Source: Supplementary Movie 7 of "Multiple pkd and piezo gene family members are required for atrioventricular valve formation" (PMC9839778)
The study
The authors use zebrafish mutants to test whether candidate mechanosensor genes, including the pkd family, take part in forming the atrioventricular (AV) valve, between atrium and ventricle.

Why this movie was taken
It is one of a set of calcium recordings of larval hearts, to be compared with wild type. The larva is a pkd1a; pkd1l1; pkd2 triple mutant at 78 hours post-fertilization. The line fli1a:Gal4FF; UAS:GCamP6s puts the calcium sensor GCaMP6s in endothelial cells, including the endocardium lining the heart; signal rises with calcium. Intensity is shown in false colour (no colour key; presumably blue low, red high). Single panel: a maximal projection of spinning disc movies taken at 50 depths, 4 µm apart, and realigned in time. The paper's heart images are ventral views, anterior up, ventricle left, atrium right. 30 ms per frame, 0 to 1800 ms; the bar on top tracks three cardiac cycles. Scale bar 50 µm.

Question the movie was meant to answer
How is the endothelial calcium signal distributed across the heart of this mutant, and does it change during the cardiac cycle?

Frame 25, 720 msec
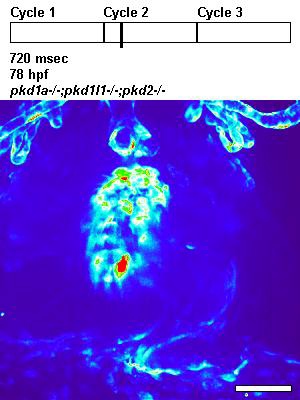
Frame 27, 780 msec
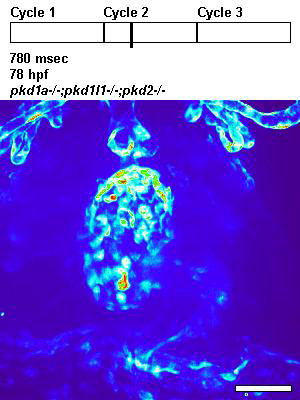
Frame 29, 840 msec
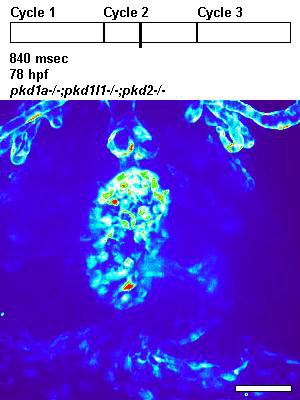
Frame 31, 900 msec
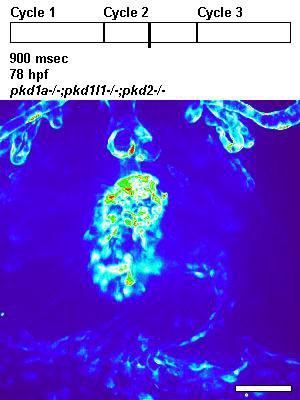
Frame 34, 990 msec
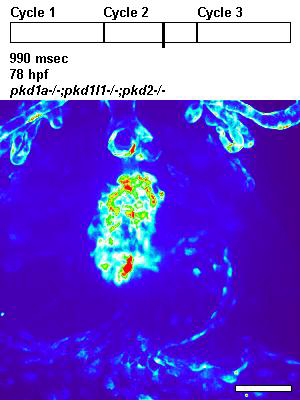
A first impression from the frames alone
The canal patch brightens at the handover from filling to contraction and keeps brightening as atrial cells leave. Seen: the patch is faint around 690-750 msec, brightens from about 810, peaks near 900 although atrial cells are already moving away, then dims gently. The same order appears near 240-300 and 1440-1530 msec. Inference: atrial gathering alone does not explain the late rise. Canal walls pressed together is a simple alternative, but the slow time course is one GCaMP6s could follow, so a beat-locked, polycystin-independent calcium entry driven by flow reversal or squeezing remains possible.

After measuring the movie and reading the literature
Closing heart canal brightens; moving tissue likely explains it
The passage between the two chambers of this one mutant fish heart brightens in all three recorded beats just as the ventricle starts to squeeze, but its walls are swinging together there and most of the beating heart changes brightness as much, so the movie gives no good evidence of a calcium pulse.

The deciding test cannot be run: there is no second, calcium-blind colour and no raw stack. What follows separates what is seen from what is inferred.

Seen. The patch brightens in 3 of 3 beats of this one mutant larva. In a fixed box it is lowest at about 720 msec (17 units above background), peaks at about 46 near 900 msec and falls to about 27 by 1140 msec. Static gill vessels change only 1.01-fold, and the beats are not copied frames.

Seen. The box does not hold the same tissue. Two bright bands, about 31 µm apart when the ventricle is full, swing together, merge at the brightness peak and part again. The lower one travels through the box in every beat. So the departure of atrial cells does not isolate a late calcium rise: other tissue, by position the canal and ventricular rim, is arriving.

Seen. In the mutant the canal is not special. Of 14 non-overlapping heart boxes, 12 swing at least twofold, 6 (canal included) match its relative swing and 13 its absolute swing. Ventricular brightness mirrors ventricular area (r = -0.91). The canal's trough falls in the fastest frames, when atrial texture blurs and static texture does not.

Inferred. Overlap, blur and projection of a single-colour sensor make most or all of the brightening (about 82%).

Against this reading. Following the lower band does not remove the swing: 1.6-2.1x in three strips and 2.5-3.3x in the outermost. In wild type the canal has the largest absolute swing of all 40-46 boxes, though it is also among the brightest regions. Simple in-plane packing fails, because summed signal is not conserved. The sensor could follow the tracked fall of 7-29%; the kinetic argument limits only the fixed-box swing and depends on an assumed decay. Some calcium change is not excluded.

Controls. The one wild-type movie shows the same order in 3 of 3 beats; the one still heart is flat. Stopping the heart removes motion and flow together, so this does not tell them apart.

The paper compares two cardiac states along the heart (Fig. 4, Fig. S4), reports no significant state difference in the wild-type canal, and gives no within-beat course. Motion sensitivity of such recordings is documented for zebrafish heart muscle (PMC8771564, PMC11118826). Polycystin-independence, flow reversal, squeezing, Piezo and Trpv4 are all untested here. The result is a caution about single-colour canal brightness, not a new calcium event.

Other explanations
(a) Beat-locked calcium entry in canal cells, alone or on top of motion, not needing the three polycystins: about 10%. For: tracked-band kinetics are allowed; the wild-type canal has the largest absolute swing; phase is compatible with retrograde flow from about a quarter of the cycle in Movie 5 (other larva, phase zero not matched). Against: in the mutant the canal is not exceptional (6 of 14 boxes swing as much relatively, 13 of 14 absolutely). Flow reversal, squeeze, Piezo and Trpv4 are all untested here.
(b) Realignment error between the 50 separately recorded planes, or compression blocks, as the main cause: about 8%. For: the patch looks flat and box-like in frames 28-30. Against: the bands move continuously and the event repeats in 3 of 3 cycles.
(c) Bleaching, gain drift, saturation: rejected by static gill and mid-scale values. Slow focus drift is not supported, as 3 of 3 cycles match.
(d) Atrial cells gathering: not needed; the merging bands arise from the canal and ventricular rim (position read from the projection; cell identity not shown).
(e) Flat tnnt2a morphant as proof of calcium: does not discriminate, since stopping the heart removes motion and flow together.

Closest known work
Nearest, opened: PMC8771564. GCaMP imaging in the zebrafish heart is highly sensitive to movement; fluctuations of a calcium-insensitive construct are due to motion. Same artefact class; differs in cell type (cardiomyocytes) and sensor (ratiometric).
PMC11118826 (opened): fixed regions over a beating zebrafish heart are prone to motion artefacts; uses ratiometric sensors including mCyRFP1-GCaMP6f. Cardiomyocytes, not canal endocardium. It offers a sensor of the kind the deciding test needs.
PMC9839778 (source, opened): same movie, two states, no time course, no motion control.
PMC8794269 and PMC13101866 (opened by word search): no match for GCaMP or calcium terms searched. PMC12289310 (opened by word search): GCaMP6s for heart calcium transients, reported under myocardial function.
The 48 hpf AV canal calcium paper cited as reference 10 was not found and not opened.
Left as new: only the measured within-beat course in this mutant movie, which is not a biological finding.

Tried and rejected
Bleaching and gain (gill 1.01x); copied frames; a canal-specific swing in the mutant (6 of 14 boxes reach it relatively, 13 of 14 absolutely); conserved signal under in-plane packing (failed: canal column sums and ventricular sum both change); sensor kinetics as decisive (depends on assumed half-decay). My earlier statement that the tracked band swings only 1.6x was too narrow: across four strips and 3 cycles it is 1.6-3.3x. My earlier canal rank (39th percentile) was without background subtraction; with it, 17-43% absolute and 52-63% relative. Limits: 1 mutant, 1 wild-type, 1 morphant movie; compressed false colour; hand-anchored colour scale; no raw stack.

